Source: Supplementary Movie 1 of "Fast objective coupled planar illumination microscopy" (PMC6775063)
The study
The authors build a light sheet microscope that scans the light sheet and objective together through the sample, and share each image between two cameras to raise the frame rate. They try it on the brains of living larval zebrafish.

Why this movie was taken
It is a whole-brain imaging demonstration. A 5-day-old larva with the calcium indicator GCaMP6s under the pan-neuronal HuC promoter (the main text could be read as GCaMP6f) is held in agarose in a tube. Green and magenta are not two markers: they distinguish the image halves taken by the two cameras and stitched together. Single planes are shown in the order recorded, so depth changes from frame to frame; the microscope images on both forward and reverse sweeps. Volume 1020 × 348 × 200 µm, voxels 0.65 × 0.65 × 5 µm, 10 volumes per second, playback slowed 10×. Stripes were reduced by filtering. No clock or scale bar is visible in the frames supplied.

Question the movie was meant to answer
What does the brain look like in each plane during fast volume scanning, and how do the two camera halves compare and meet?

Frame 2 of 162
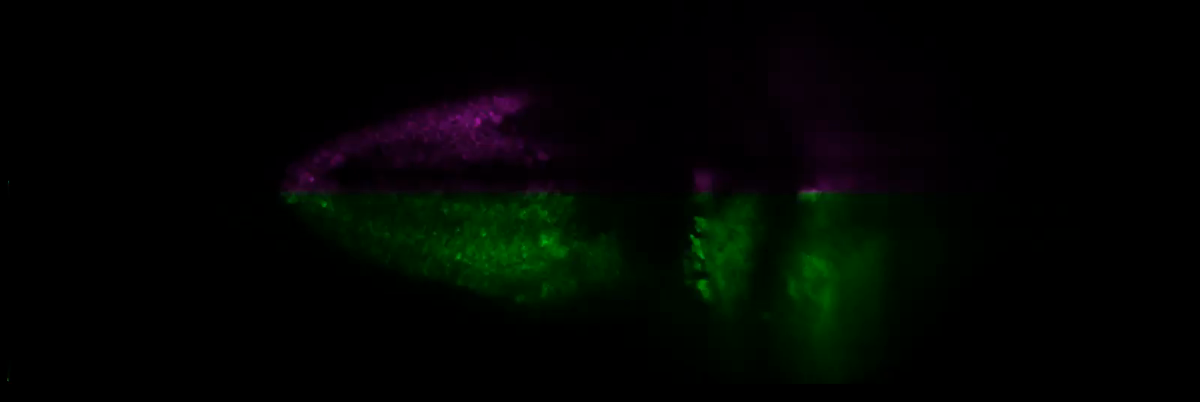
The system is the living brain of a 5-day-old zebrafish larva, whose neurons carry GCaMP6s under the pan-neuronal HuC promoter. Firing opens voltage-gated calcium channels, and calcium binding brightens the sensor. Resting neurons also glow faintly, so brightness reflects expression, calcium and optical access together. At 40 steps per volume and 10 volumes per second, 162 frames span only about 0.4 s. Because GCaMP6s typically decays over hundreds of milliseconds to seconds, most frame-to-frame change should come from depth, so activity could be judged only by comparing the same plane on successive sweeps.

This optical section crosses only part of the brain. Densely packed neurons form a wedge that narrows to a point, probably the hindbrain tapering toward the spinal cord; its bright grains are compatible with cell bodies. Farther along, probably rostrally, a narrow band and a hazier patch mark separate neural territories that I cannot yet name securely. The dark gaps may be ventricle, non-neuronal tissue, tissue outside this plane, or shadow.

The camera seam runs close to the midline, and one side is much dimmer rostrally. Uneven illumination, tilt or camera differences could explain this, so it is not evidence of lateralised activity. One frame cannot show who is firing.

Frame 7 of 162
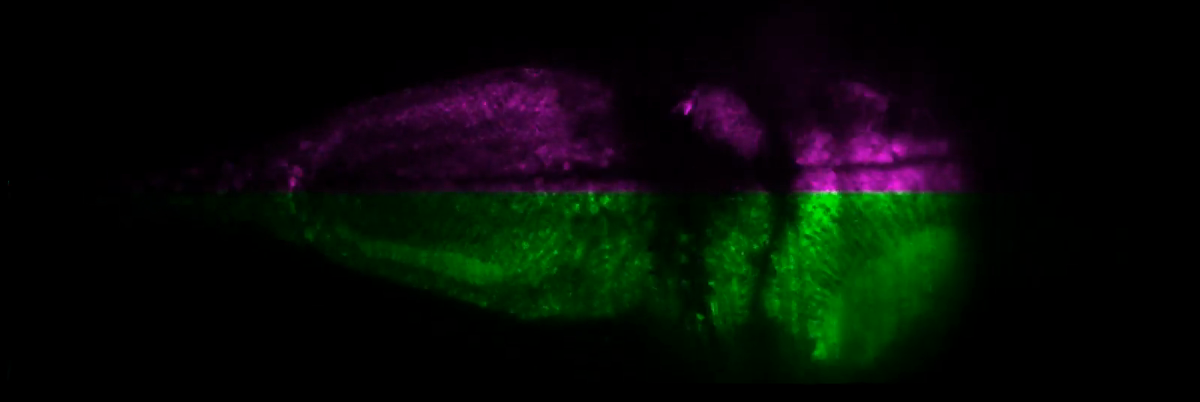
The larva's brain has barely had time to change: five planes take about 12.5 ms, less than a GCaMP6s transient needs to rise, so the growing regions reflect roughly 25 µm of depth rather than neurons switching on. The sweep probably runs dorsal to ventral, since the hindbrain broadens and faint neural tissue, probably rostral spinal cord, appears behind its tip.

The rostral haze now resolves into what is very likely optic tectum. Densely packed, grainy neurons lie medially and caudally, like the periventricular cell layer, beside smooth neuropil where, in larval zebrafish, retinal axons contact tectal dendrites. Oblique striations between them suggest cells and neurites aligned toward that neuropil. The band behind is probably cerebellum, and the smooth lateral stripe in the hindbrain may be a fibre or neuropil tract.

The dimmer side gains cerebellar and medial tectal tissue later, supporting tilt. Its lateral tectum is still mostly dark, but a first faint lateral sliver is already entering, so the plane has probably only begun to cut that lobe. A dark cleft, probably the midline, places the seam slightly off-centre.

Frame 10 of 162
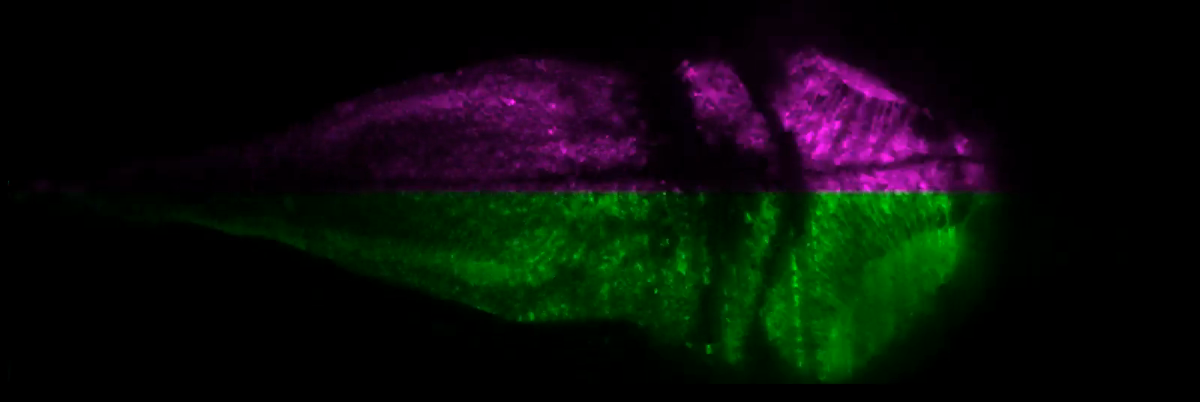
The larva's neurons have had about 7.5 ms, too short to read the new signal as firing; the section has instead moved roughly 15 µm, probably ventrally. The tectal lobe on the later-appearing side fills in outward from the midline and inward from its lateral sliver until the two meet, as expected when a tilted plane sinks into a domed lobe.

Both tectal lobes now show grainy cell layers, fine striations and smooth lateral neuropil. The striations slant in opposite directions on the two sides, which favours anatomy over light-sheet stripes. In larval tectum, periventricular neurons send a neurite radially into the neuropil, where retinal input arrives; bundled neurites probably form the bright lines, and HuC-negative radial glia could contribute dark ones.

The hindbrain now continues into a thin caudal taper, strengthening the spinal cord reading. The probable cerebellum thins into a band on one side while extending medially on the other. Bright cells that appear in single planes are not evidence of spiking.

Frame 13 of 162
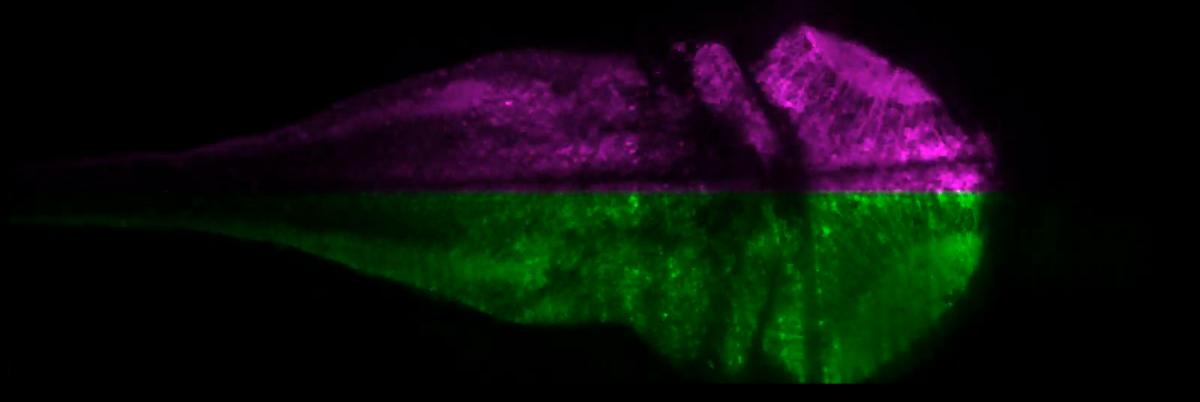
The larva's neurons again have only about 7.5 ms, so what grows here is the cross-section of the brain, sampled some 15 µm deeper. On the later-appearing side, the tectal neuropil broadens and fills the former rostrolateral gap. Fine striations keep meeting its inner border in each plane, supporting radially arranged neurites. The central cell territory looks dimmer, while bright grainy cells cluster caudolaterally and beside the rostral midline; depth, density or expression could explain this.

The caudal taper now extends out of view as two thin lateral bands around a darker core, strengthening the spinal cord reading. In larval cord, longitudinal axons run largely laterally, so the bands may be fibre tracts, perhaps continuous with the hindbrain's smooth stripes.

An intensely bright round spot in the tectum appears in just one plane, so it is probably a small cell or particle sectioned once, not a detectable calcium transient. The straight dark line across the opposite tectum is probably a light-sheet shadow.

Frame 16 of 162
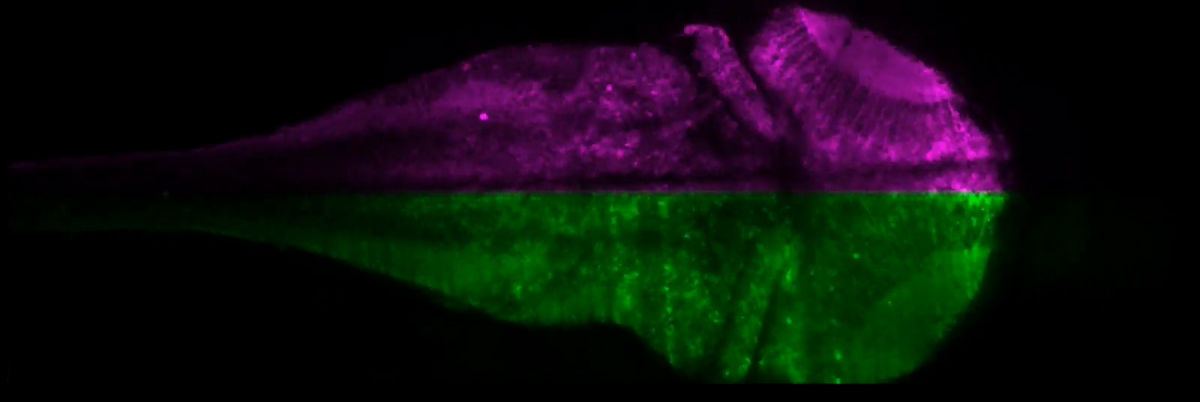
The larva's neurons have again had only about 7.5 ms, so this is still anatomy, sampled roughly 15 µm deeper. The later-appearing tectal lobe now shows its wiring plan most clearly: a smooth, well-bounded neuropil faces a palisade of fine radial lines leading back to the grainy medial and caudal cells. The dimmer zone between them persists through successive planes. If this GCaMP is excluded from nuclei, as is common, tightly packed somata with little cytoplasm could look dark between brighter neurites.

On the same side, hindbrain cells fill in toward the cerebellar band, and thin curved processes, probably axon bundles, cross the remaining gap. The cord's lateral band sharpens there as its partner fades, fitting tilt.

One round hindbrain spot stays in place across three planes, so it is probably a strongly expressing cell rather than a spike. The opposite tectum's straight dark line fades with depth, consistent with a local shadow.

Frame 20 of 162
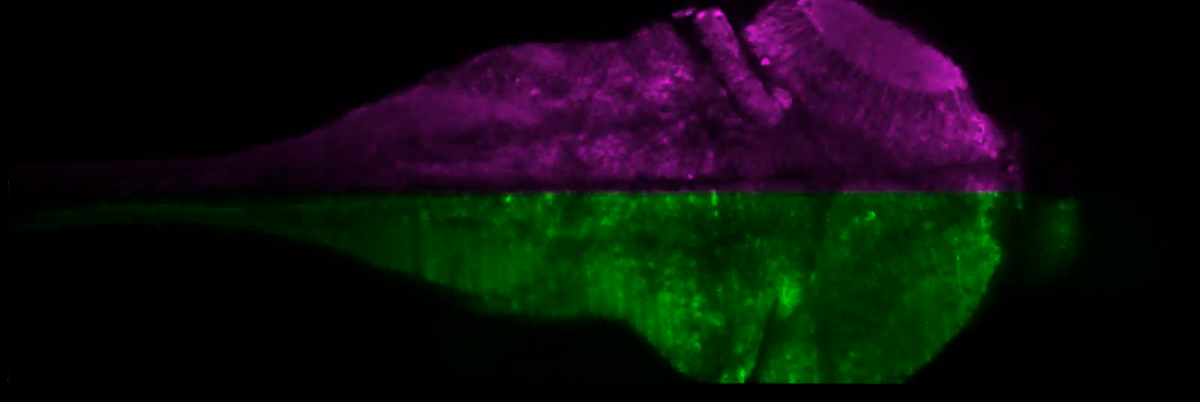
The larva's neurons have had only about 10 ms, so the section has again changed by depth, about 20 µm, rather than by firing. The strongly expressing hindbrain spot loses more than half its contrast in one 2.5 ms step and is gone by the next, far faster than GCaMP6s can decay, so the plane must have left that cell.

A separate patch of neural tissue emerges rostral to the tectum, mainly on the earlier-appearing side, as tilt predicts. It is probably dorsal forebrain, perhaps habenula or telencephalon. In the opposite tectum, the medial cells progressively dim and the bright rostromedial cluster shrinks, while the neuropil stays smooth and sharply bounded. The plane may be leaving the densest cell layer or approaching the ventricle; weaker light could also contribute.

The probable cerebellum is splitting from its neighbours: one band ends medially in a rounded cell cluster, and its partner narrows to a bright medial knot. On the earlier-appearing side of the cord, a sharp band comes up roughly 15 µm medial to the one that had faded, so it is probably a different fibre tract entering the plane rather than the same one returning.

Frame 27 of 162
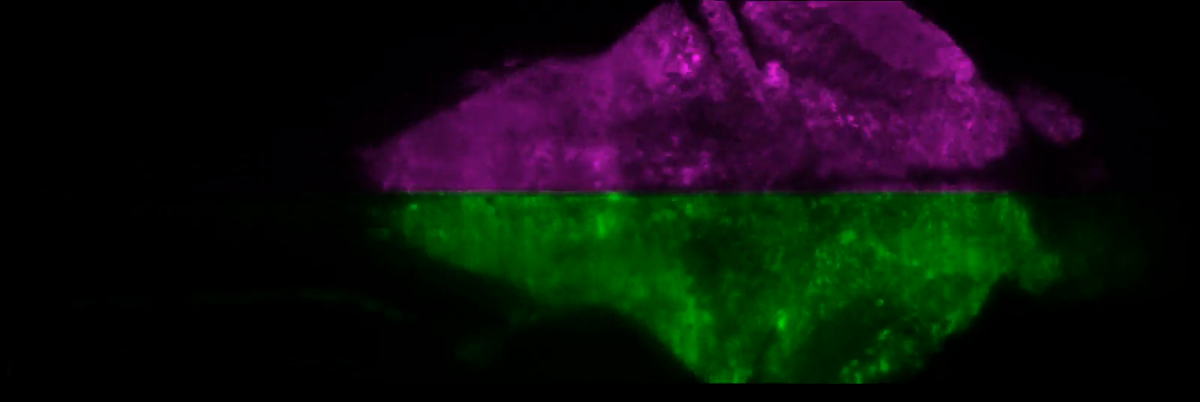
The larva's neurons have had only about 17.5 ms, so the changes still come mainly from depth: some 35 µm deeper, the section is passing from dorsal roof structures into the brain's core. In the later-appearing tectal lobe, a dark curved cleft opens beneath the radial layer and grainy neurons fill in medial to it, extending rostrally. The cleft is probably tectal ventricle, which favours the ventricle explanation for the earlier dimming; the cells beyond it are probably tegmentum, pretectum or thalamus.

The forebrain patch gains a partner across the midline. Paired compact masses about 50 µm across fit habenulae better than telencephalon.

The spinal cord leaves the plane within a few steps, after a row of bright spots, perhaps cord neurons, lines the midline. The hindbrain ends bluntly and its caudolateral part looks smoother, consistent with the neuropil lying ventrolateral to somata in larval hindbrain. A faint strand beside the former cord may be lateral line nerve.

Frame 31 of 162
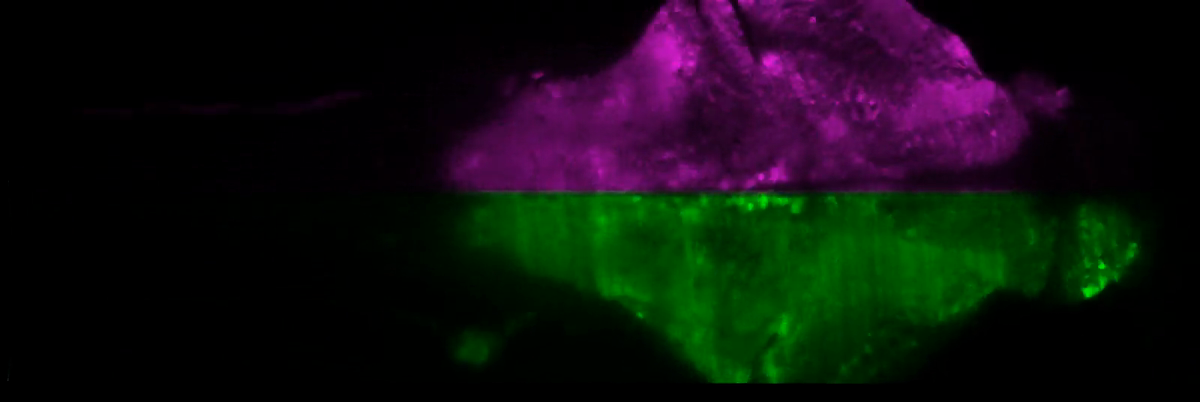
The larva's neurons have had only about 10 ms, so depth again dominates: some 20 µm deeper, the section is leaving the caudal brain and entering the forebrain. The hindbrain's caudal end recedes rostrally by a similar amount at each step, as expected if the plane is slipping out through its underside.

A new domain with bright, discrete cells grows rostral to the diencephalon, behind a dark transverse gap. It is probably telencephalon, appearing on the earlier-appearing side as tilt predicts. The opposite rostral patch shrinks, fitting a compact habenula.

The lateral line reading gains support: a second thin strand appears on the later-appearing side, and the first side now shows a compact mass about 30 µm wide beside the hindbrain. This is very likely the posterior lateral line ganglion, whose sensory neurons carry hair-cell signals to the hindbrain; the faint process reaching medially may be its central root. The dark bay just rostral probably holds the unlabelled ear.

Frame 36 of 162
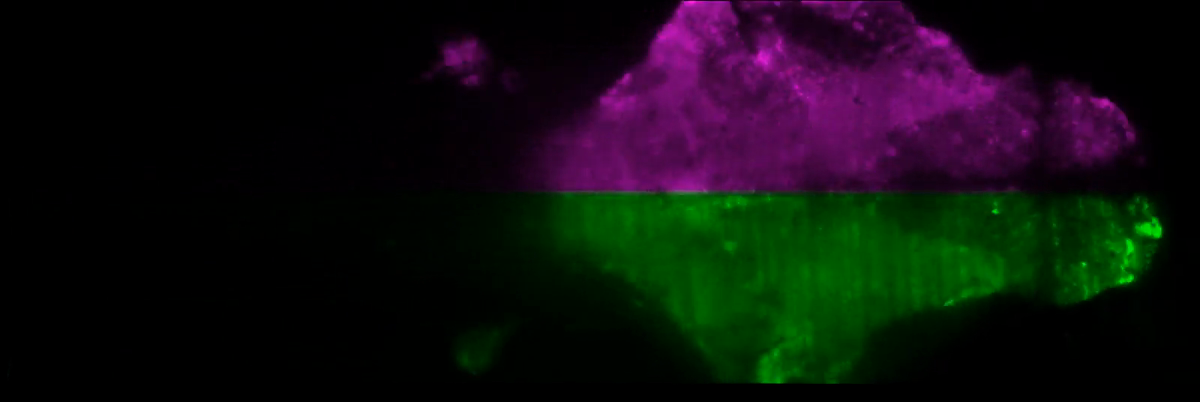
The larva's neurons have had only about 12.5 ms, so depth again explains the changes: the section lies some 25 µm deeper, losing hindbrain and gaining forebrain. The probable telencephalon is now paired. Its later-appearing half emerges faintly and grows behind the same dark transverse gap, while the first half gains very bright cells at its rostral edge, perhaps near the olfactory bulb.

The lateral line reading strengthens. On the later-appearing side, the thin strand shortens toward the head, and a grainy mass about 40 µm wide then appears just rostral to it, like an afferent nerve leading to its sensory ganglion. It emerges several planes after its partner, as tilt predicts. A dark bay rostral to each ganglion probably marks the ear.

The hindbrain's caudal end keeps receding, and its bright midline cells fade, leaving smoother tissue, probably ventral neuropil and fibre tracts. One spot at its edge lasts three planes, fitting a cell; fine stripes across the earlier-appearing half are probably illumination artefacts, not fibres.

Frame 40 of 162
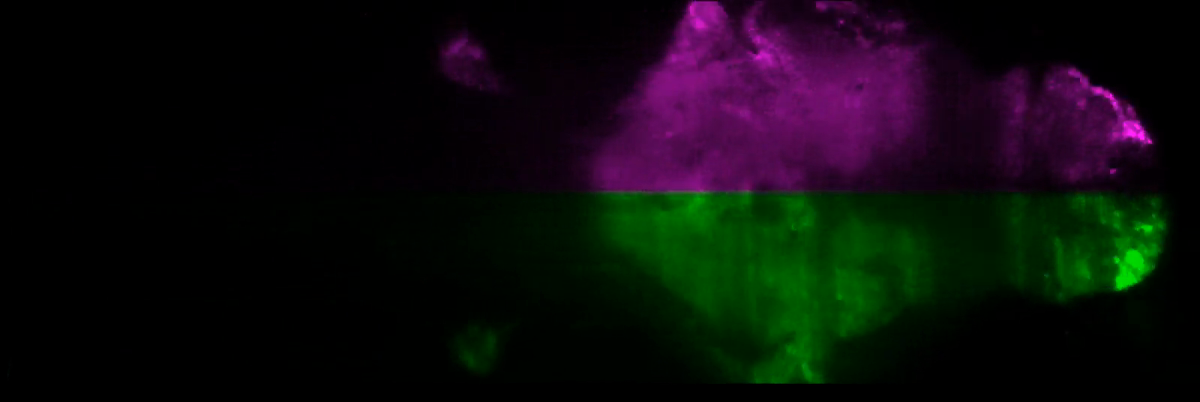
The larva's neurons have had only about 10 ms, so these remain depth changes, roughly 20 µm deeper. Over the last two planes, the tissue between midbrain and telencephalon dims on both sides along straight transverse edges. Neurons are unlikely to fall silent that fast, and anatomy seldom ends so straight. A sideways light sheet is probably being blocked by a pigmented eye, so this dark zone, and perhaps the narrower gap I read as a tissue boundary, may be partly shadow.

The forebrain stays visible beyond it. On the earlier-appearing side, scattered bright cells give way to a solid cluster; on the other, a beaded bright rim extends rostromedially and ends in a similar cluster, the delay fitting tilt. These are probably olfactory bulb or olfactory sensory tissue, where odour signals enter the brain.

The hindbrain's caudal end recedes further, while both lateral ganglia persist; the later-appearing one now tapers toward the hindbrain, consistent with a central root.

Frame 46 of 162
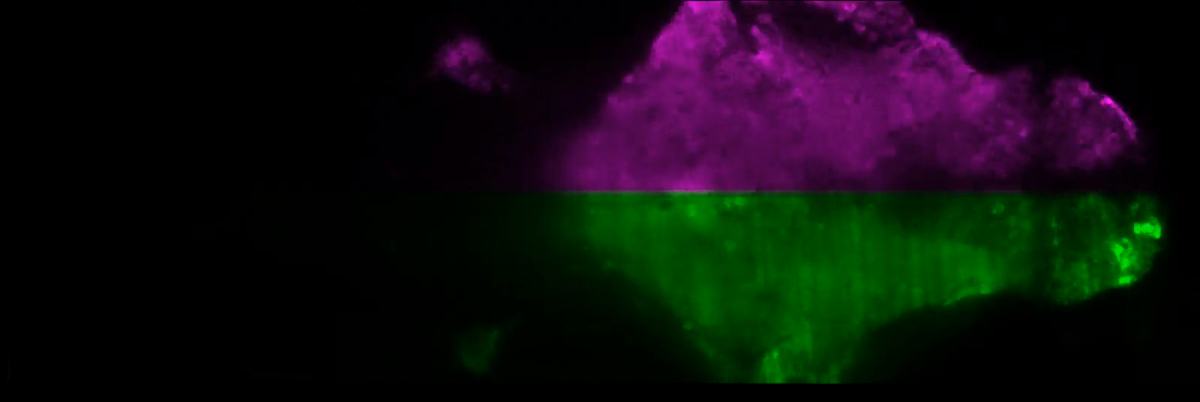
The larva's neurons have had about 15 ms, but the section is now retracing anatomy: the sweep reversed between two nearly identical deepest planes, then revisited earlier depths in mirror order. Agreement between revisits 2.5 and 7.5 ms apart shows that the structures are stable, though it cannot exclude slower activity. Pairs toward the top of the sweep, up to about 0.2 s apart, will test firing better.

The diencephalic territory refills within a few planes, restoring both halves together. Neurons did not reactivate; the light sheet is probably clearing the eye's shadow. A narrow gap behind the telencephalon persists, so it may be partly anatomical.

The hindbrain extends caudally again. The later-appearing half loses its solid rostral cluster to a thinner rim while the other keeps part of its own, as tilt predicts in reverse. A rounded midline structure visible only around the deepest planes is perhaps the interpeduncular nucleus.

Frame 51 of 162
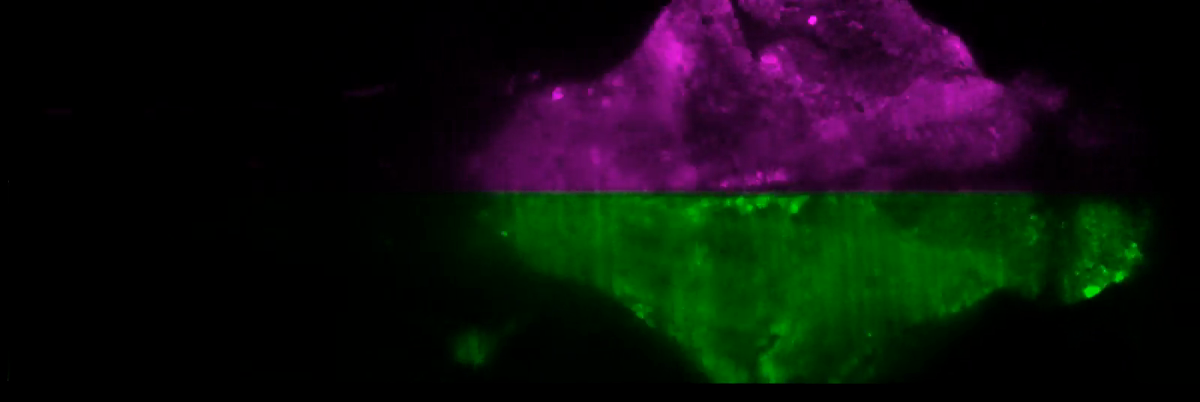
The larva's neurons have had only about 12.5 ms, so depth still sets the pattern: the section climbs roughly 25 µm, regaining hindbrain while leaving the ventral forebrain. On the later-appearing side, the telencephalic patch shrinks and nearly vanishes while its partner persists, the reverse of their entry order and again as tilt predicts.

The lateral line anatomy also replays backward. That side's ganglion fades over three or four planes as a thin strand reappears caudally, supporting a nerve joined to its sensory ganglion; the opposite ganglion remains.

Bright cells return along the midline in both halves, and the dark cleft lateral to the midbrain core sharpens again, probably tectal ventricle. At the hindbrain's caudal edge, two neighbouring spots appear in succession, so these are probably adjacent cells sectioned in turn, not one moving cell. Another spot spans three planes, brightest in the middle one, as a sectioned cell should. None of this demonstrates firing.

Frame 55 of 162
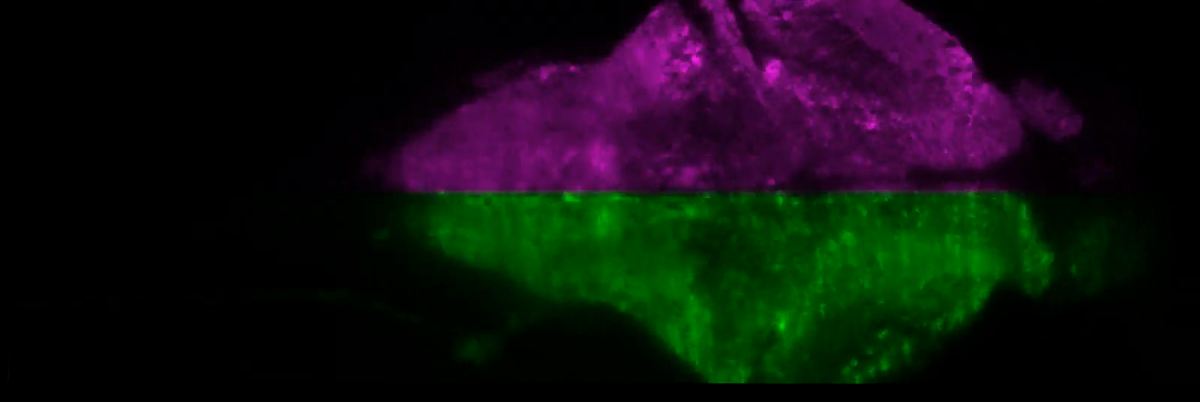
The larva's neurons have had only about 10 ms, so depth still explains the pattern: the section climbs roughly 20 µm, and the hindbrain regains its tapering caudal end on both sides.

The lateral line evidence is now bilateral. On the earlier-appearing side the ganglion dims as a thin strand emerges caudally and leads toward it, a few planes after the same exchange on the other side. The opposite strand fades out, consistent with a narrow afferent nerve crossing few planes.

The earlier-appearing telencephalon loses its bright cells and then fades, while a compact mass sharpens rostral to the opposite tectum. This is perhaps the habenula met on the way down, though it lies rather laterally. Discrete cells also return along the earlier-appearing midbrain's lateral margin, beyond a dark gap, probably as tectal tissue re-enters.

A pair of bright hindbrain patches flanks the midline through several planes. Their symmetry suggests paired cell clusters or neuropil, although an illumination stripe crosses them; firing cannot be judged here.

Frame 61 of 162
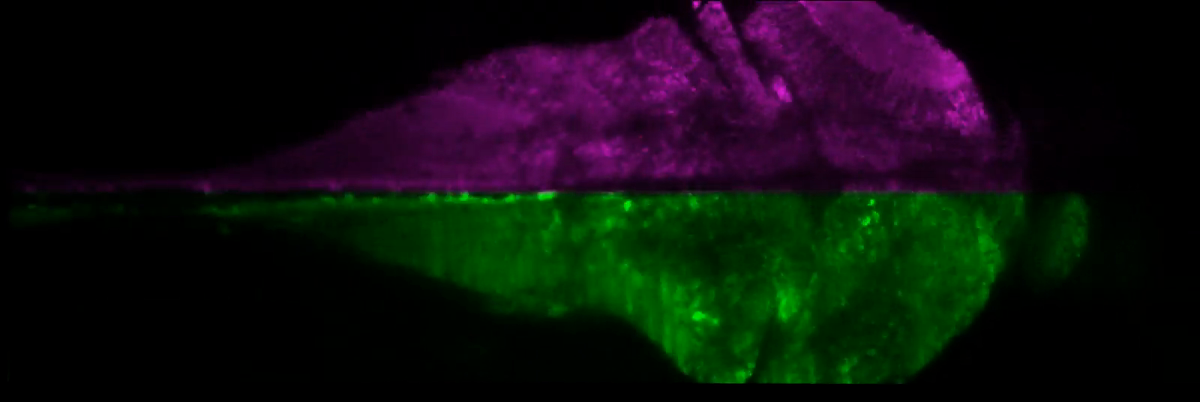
The larva's neurons have had only about 15 ms, so depth still explains the pattern: the section climbs some 30 µm from the brain's core back toward the tectum and spinal cord. The cord re-enters within four planes, first as a taper behind the hindbrain, then as a faint far-caudal piece that the taper nearly joins, perhaps because the body axis bends slightly. A row of bright spots again lines its midline, much as about 0.1 s earlier on the descent, so these are probably fixed cells near the cord's underside, though the seam lies alongside.

In the later-appearing tectum, radial lines again reach toward the neuropil and grainy cells gather rostrally, while the rounded diencephalic lobe recedes medially. The compact rostral mass breaks into discrete cells and vanishes as its partner rounds up opposite, supporting paired habenulae, although dorsal telencephalon remains possible.

The last lateral line strand and ganglion disappear. A paramedian cell cluster opposite brightens over several planes, too fast to imply GCaMP6s transients.

